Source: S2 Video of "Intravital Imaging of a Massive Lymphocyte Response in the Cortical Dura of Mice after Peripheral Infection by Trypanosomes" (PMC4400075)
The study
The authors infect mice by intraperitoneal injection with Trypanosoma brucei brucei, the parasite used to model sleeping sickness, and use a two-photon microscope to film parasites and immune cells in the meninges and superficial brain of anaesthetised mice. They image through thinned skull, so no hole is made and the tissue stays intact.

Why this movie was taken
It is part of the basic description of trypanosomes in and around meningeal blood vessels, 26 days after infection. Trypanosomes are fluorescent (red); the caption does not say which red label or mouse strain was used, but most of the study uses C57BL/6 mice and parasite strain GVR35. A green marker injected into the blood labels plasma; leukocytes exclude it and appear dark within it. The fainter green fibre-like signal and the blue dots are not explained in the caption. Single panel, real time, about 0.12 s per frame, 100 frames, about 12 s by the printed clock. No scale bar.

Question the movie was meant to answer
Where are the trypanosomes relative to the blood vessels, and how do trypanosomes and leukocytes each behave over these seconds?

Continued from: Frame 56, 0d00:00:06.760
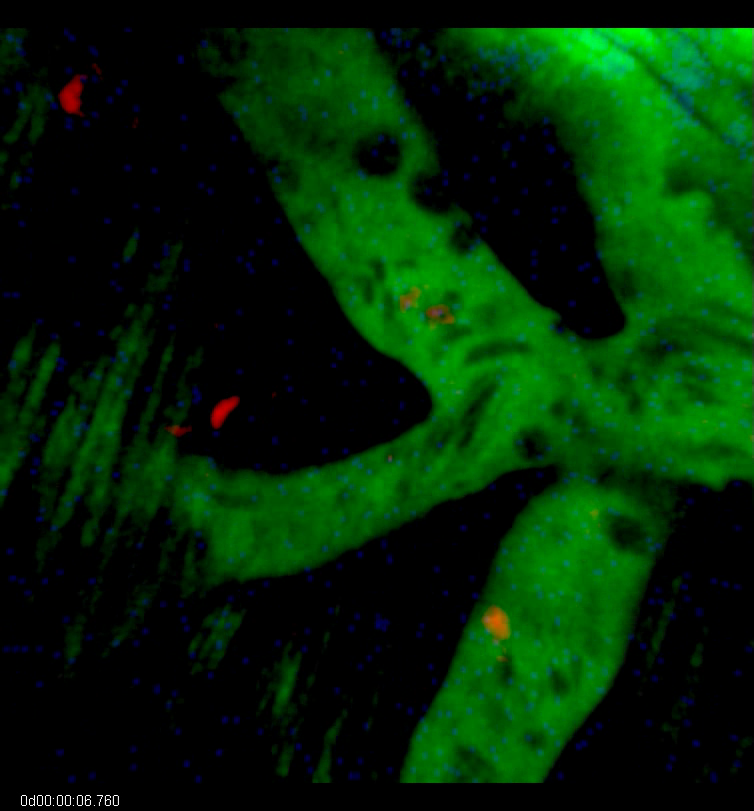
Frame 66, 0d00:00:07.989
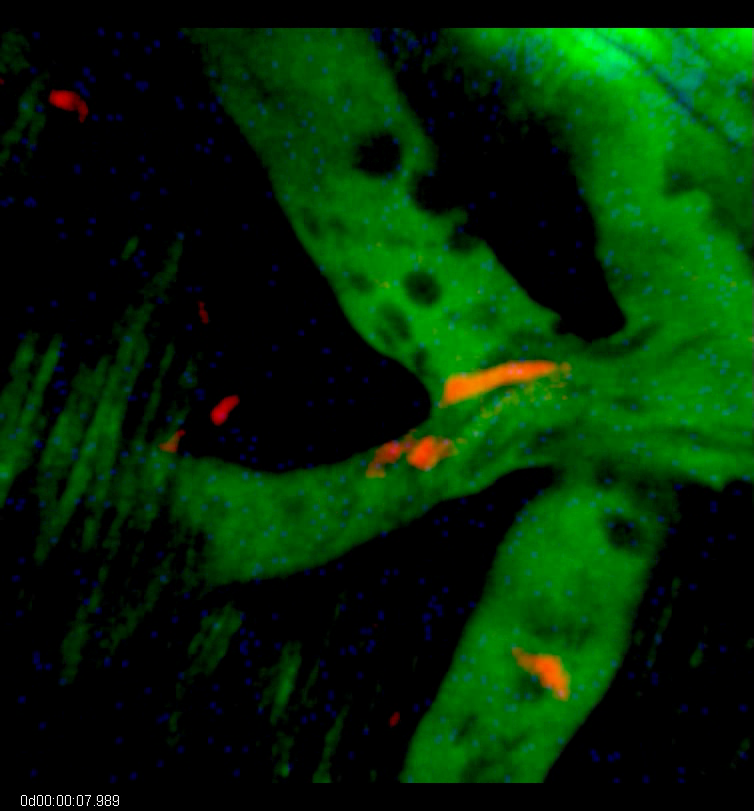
The fifth leukocyte has left its slow roll: it creeps one step farther toward the left branch's mouth, then no void marks its place or continues its path 0.12 s later. Its tethers probably broke and the blood took it, though it could have left the focal plane. Rolling here need not end in firm adhesion. By contrast, the three leukocytes in the upper vessel keep their positions. The fourth, in the lower vessel, has edged away from the wall by about a third of its width since the movie began, too gradually to notice from scan to scan. A round void of similar size at the upper vessel's base is probably a passing leukocyte.

The bloodstream delivers two trypanosome bursts separated by a lull. In the upper vessel, a parasite again jumps about three leukocyte widths outward in 0.12 s. At the end, a smeared streak crosses the junction while parasites occupy the left branch's mouth, fitting trunk-fed flow. In the lower vessel, successive positions advance toward the junction by about one to one and a half widths per scan, shorter steps than in the upper vessel, so slower inflow fits.

Outside, the far trypanosome swings nearly a quarter-turn and hooks, while the brighter parasite beside the left branch hardly changes; neither travels far.

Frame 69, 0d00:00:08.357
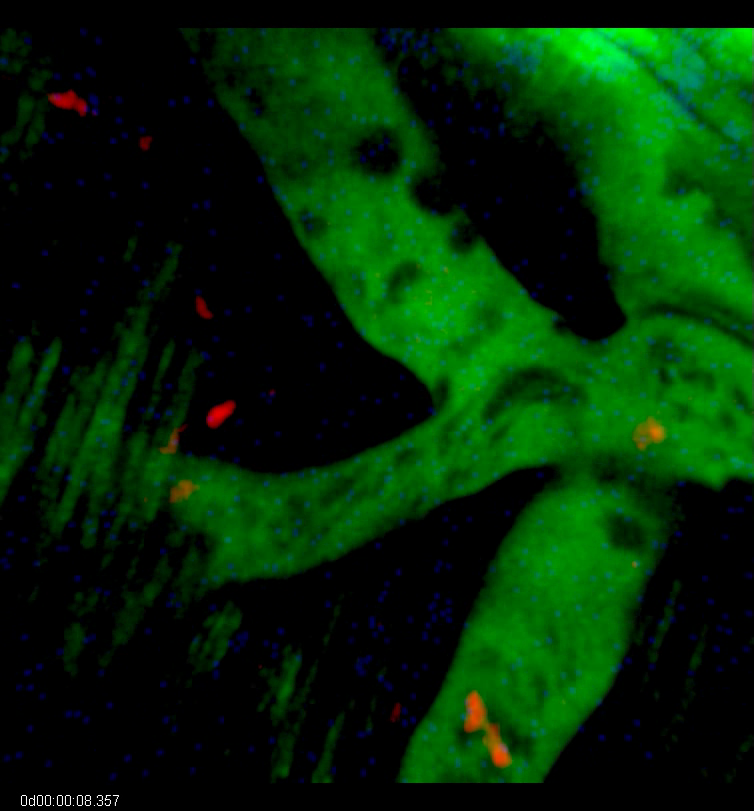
The bloodstream turns over its trypanosomes again: the junction streak and the parasites at the left branch's mouth vanish within 0.12 s, as does the one in the lower vessel. A hooked parasite then lies beside the wall of the broad limb across the wedge from the upper vessel. By the next scan it is gone and a thin, curved streak spans the junction. If they are the same cell, blood carried it over three leukocyte widths, fitting trunk-fed flow, and its change of outline again suggests smearing during the scan.

At the left branch's far end, a dim parasite shifts only about one leukocyte width in 0.12 s, so flow there may be slower, unless two cells are involved. The round void at the upper vessel's base disappears at once, as a passing cell would, while all four adherent leukocytes hold position.

Outside, the far parasite unhooks into a wavier strand and its faded partner reappears nearby. This supports my reading that the partner had left focus. A thin parasite near the junction thickens in place.

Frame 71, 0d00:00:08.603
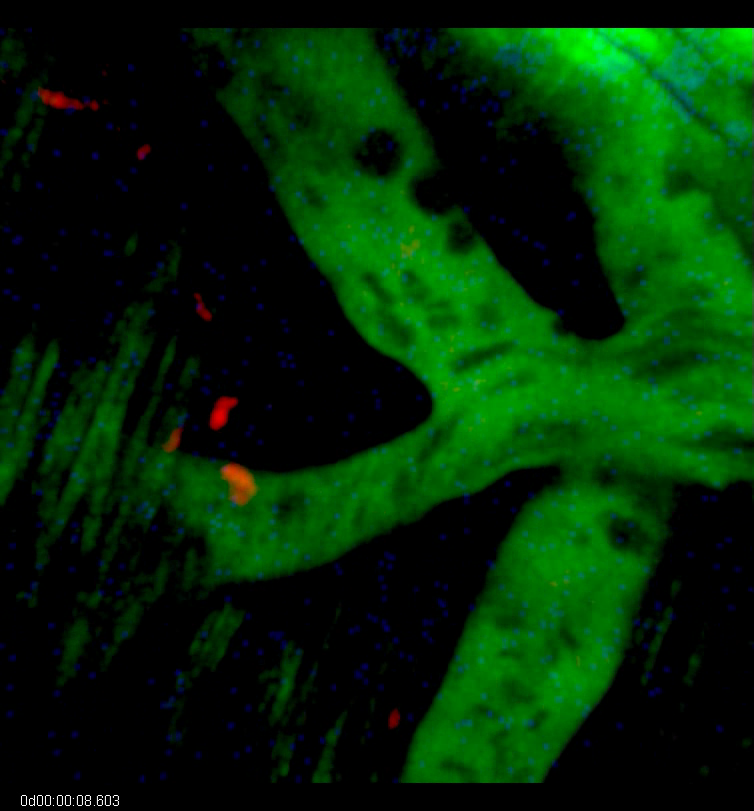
The lower vessel keeps feeding the junction alongside the trunk. Two trypanosomes there, keeping their spacing with dark cells beside them, shift together toward the junction by half to three-quarters of a leukocyte width in 0.12 s, in the direction earlier parasites took. The two are gone by the next scan, however, faster than that pace predicts, so they may have left focus.

At the junction, a parasite smeared over two to three leukocyte widths bends around the wedge between the broad limb and upper vessel, then vanishes. Its shape follows the stream past the wedge, but its direction cannot be read from one scan. Three parasites appear in the left branch and only one remains 0.12 s later, giving no reliable direction.

All four adherent leukocytes hold position over this quarter-second. Outside, the far trypanosome straightens and lengthens, and the bright one beside the left branch turns more upright and bends, as flagellar beating would produce, with little net travel.

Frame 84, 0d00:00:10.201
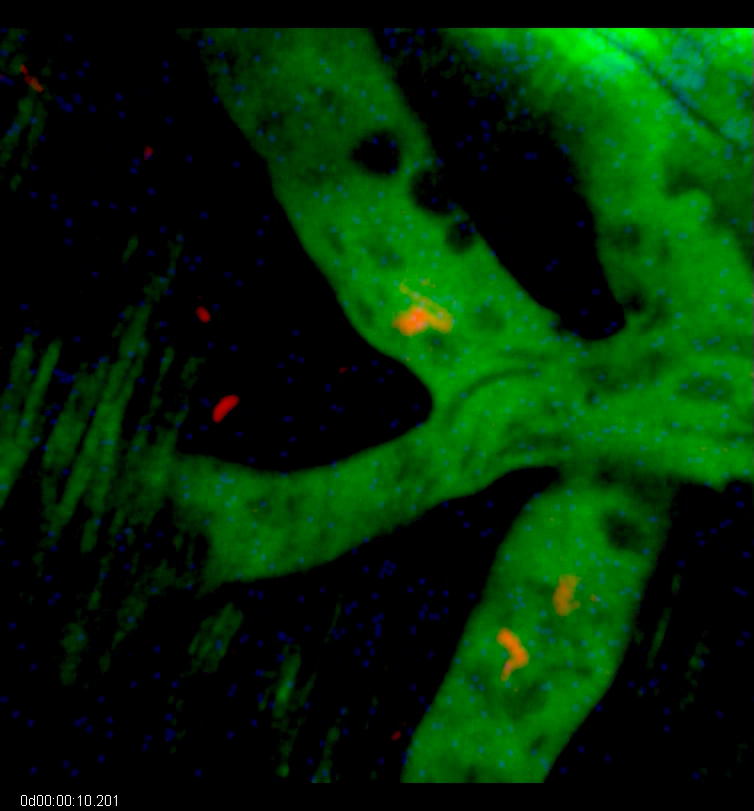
The far extravascular trypanosome appears to drift by less than one leukocyte width away from the vessels over about 1.6 s, but probably mostly because part of it leaves focus: its visible area and brightness fall by more than half as the remaining signal shifts. Net swimming is therefore not shown. The one beside the left branch's fibre-covered end fades, probably by leaving focus, while its bright neighbour flexes in place.

Blood still delivers parasites in bursts. After near-empty lulls, four signals, probably separate cells, occupy the trunk and junction; 0.25 s later they are gone and parasite signal lies at the upper vessel's base, consistent with trunk-fed outflow there. Earlier in the interval one parasite steps along the upper vessel to its far end over three scans, again outward. In the lower vessel, a parasite at the far end advances, and two then lie nearer the junction, by about two or four leukocyte widths in all, fitting inflow.

The three leukocytes in the upper vessel remain attached through these bursts. The fourth continues its slow shift away from the lower vessel's wall.

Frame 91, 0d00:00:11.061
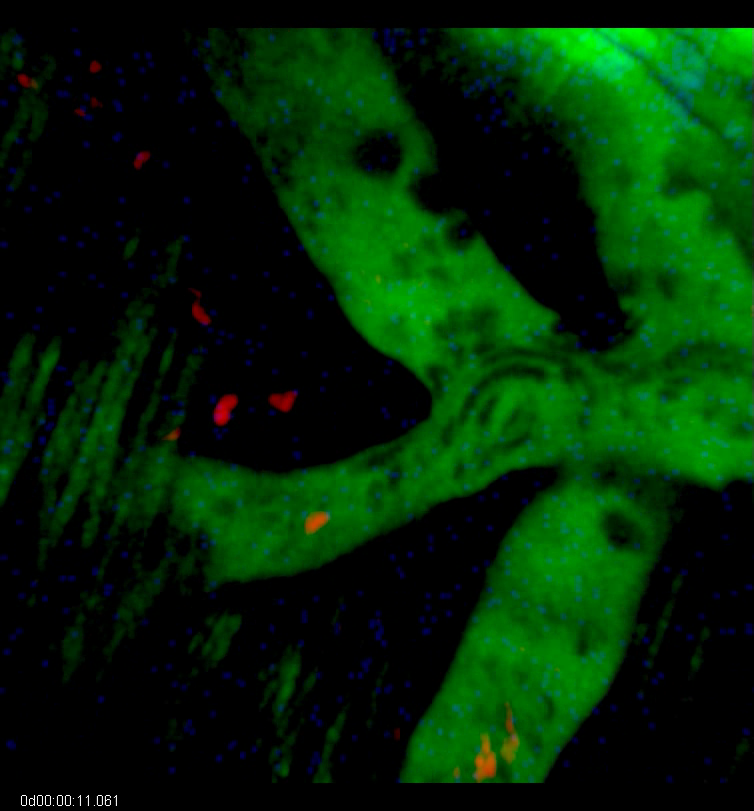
More trypanosomes become visible in the meningeal tissue, but probably not because they have just crossed a vessel wall. One beside the bright parasite near the junction grows from a trace to a full outline in place, and the one by the left branch's fibre-covered end reappears. Others brighten far from the vessels, so a slight shift in tissue depth could explain the group better than simultaneous swimming. The far parasite stays fragmentary, in keeping with partial loss of focus.

Another blood-borne burst crosses the junction and clears. Successive upper-vessel parasites step outward to its far end, supporting outflow there. In the left branch, however, two parasites with similar spacing next appear almost three leukocyte widths nearer the junction, 0.12 s later. If matched, they indicate inflow; if replaced by cells from the junction, outflow. I should leave that direction, and the diverging-junction idea, open.

The three adherent leukocytes of the upper vessel stay put while the parasites and blood cells turn over; the fourth shifts only slightly in this time.

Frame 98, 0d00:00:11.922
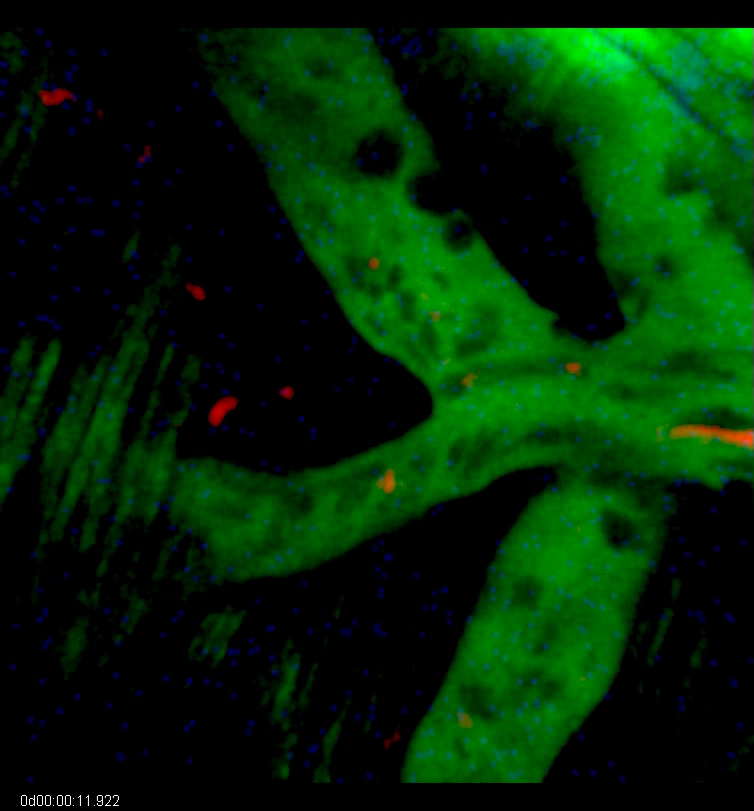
The bloodstream still appears to feed the junction from both trunk and lower vessel. In the lower vessel, two trypanosomes keep their spacing and shift together about two and a half leukocyte widths toward the junction in 0.12 s, another paired sign of inflow there. A smeared parasite in the upper vessel, if matched correctly, steps about three widths outward. For the left branch, parasite signal appears successively in the trunk, at the branch's mouth and then inside it, which again favours outflow. With two inflows, the trunk need not be simply dividing, so venules remain plausible.

Outside the vessels, the far parasite becomes longer and its signal returns toward the vessels, as expected if a hidden part of it re-enters focus. Several newly visible neighbours shrink or fade, consistent with focus changes, while the bright cell near the junction bends in place.

The three leukocytes of the upper vessel have not moved, so firm adhesion fits. The fourth has crept away from its wall by more than a third of its width over the movie while the surrounding tissue stayed still; slow crawling fits, but a turning or reshaping cell is possible. No parasite is seen crossing a vessel wall.

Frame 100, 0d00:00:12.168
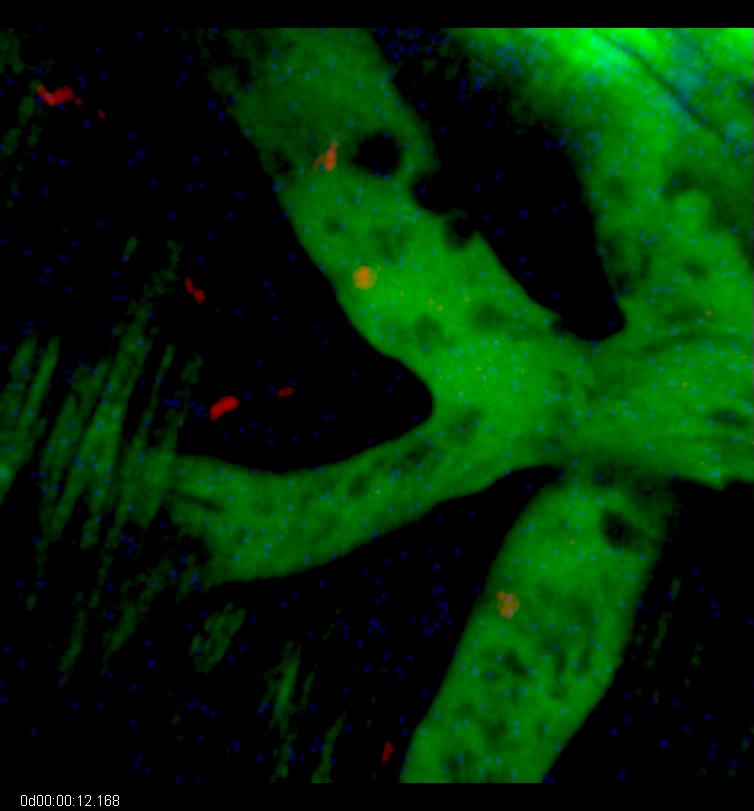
Blood carries trypanosomes into the junction from the lower vessel to the end. One dim parasite near the vessel's wall steps about one and a half, then just over one leukocyte width toward the junction in successive 0.12 s intervals. In the upper vessel, two parasites, if matched correctly, each step outward by about two widths, so flow along the lower vessel's wall may be slower. Parasites in the trunk and at the left branch's mouth vanish in the last 0.12 s without reappearing in that branch, leaving its direction unproven.

The three leukocytes of the upper vessel keep their positions to the end. The third loses its outer plasma rim, more likely from a focus shift than from movement, since it wavered by only a few percent of its width and returned. The fourth ends more than a third of its width from its starting place and now shows a brighter strip of plasma between itself and the wall, so it was not firmly fixed.

Outside, the parasite near the fibres kinks and the bright one beside the junction straightens in place, consistent with flagellar beating. A faint cell near the far parasite disappears, probably out of focus. Thus blood sweeps parasites past attached leukocytes, while tissue parasites writhe with little lasting travel.

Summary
Blood carries *T. brucei* through these meningeal vessels, while other parasites occupy the tissue outside. Intraluminal trypanosomes arrive in bursts (for example 3.56, 6.02 and 9.96 s) separated by near-empty gaps (4.67, 8.97 and 9.71 s). They cover up to three or four leukocyte widths per 0.12 s, whereas this species swims in blood at only about 20 µm/s (PMC12136433). The longest streaks are probably smeared by flow during scanning. Across the whole movie, passing cells move away from the junction in the upper vessel (about two and a half widths per 0.12 s) and toward it in the lower vessel (about two). The rolling leukocyte shows that the trunk also feeds the junction. The left branch probably drains outward, as the roller's path suggests, but parasite steps there point both ways, so its direction stays open.

Three leukocytes on one wall of the upper vessel hold position throughout. The fourth, in the lower vessel, creeps steadily by more than a third of its width, away from its wall, while the tissue stays still. A fifth slows at about 6.0 s, rolls until 6.88 s, then disappears. Extravascular trypanosomes bend and straighten, probably by flagellar beating, with little sustained travel; some appearances, losses and apparent shifts reflect focus.

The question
The movie answers this partly. Trypanosomes lie both inside vessels, overlapping plasma and turning over with flow (0 and 3.56 s), and outside, in marker-free tissue (all frames shown). Those in blood are swept along, so their own swimming cannot be separated from flow; those outside writhe near one place. Leukocytes show three behaviours: firm adhesion (0–12.17 s), slow creeping of one cell, and brief rolling (6.02–6.88 s). They are identified only by size, shape and marker exclusion. One optical plane cannot place every parasite in depth, and no wall crossing is seen, so the route out remains unknown.

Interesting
1. Trypanosomes lie outside while plasma marker stops sharply at most walls and does not build up beside them over 12 s. They may have crossed earlier without lasting bulk leak, or arrived by another route. If the faint fibres are collagen, this is probably dura, where *T. brucei* settles within two weeks and squeezes among collagen fibres (PMC5595162). Another movie of this study shows marker escaping abruptly, once together with a trypanosome, so brief openings are possible. The coexistence is fairly certain, the cause unknown. Longer volumetric imaging with labelled endothelium and sized tracers could test this.

2. The fourth leukocyte's shift is gradual and one-way, unlike the small back-and-forth brightness changes of the tissue, so real movement is likely. Intravascular crawling is one explanation; in cremaster venules neutrophil crawling depends on Mac-1 and ICAM-1 (PMC3603207). A cell turning, spreading or beginning to detach could look the same. Minutes-long stacks with labelled leukocytes, with and without LFA-1 or Mac-1 blockade, would distinguish these; P-selectin blockade would test the roller's tethers.

3. A parasite beside the lower vessel is seen about one and a half leukocyte widths farther along its outer wall at 12.17 s than at 4.79 s. It may be migrating perivascularly. My confidence is low, because signal already flickered at more than one place along that wall in the first seconds, so different parts of its body, or different cells, may have entered focus. Three-dimensional tracking with labelled collagen and vessel walls could show whether these guide it.

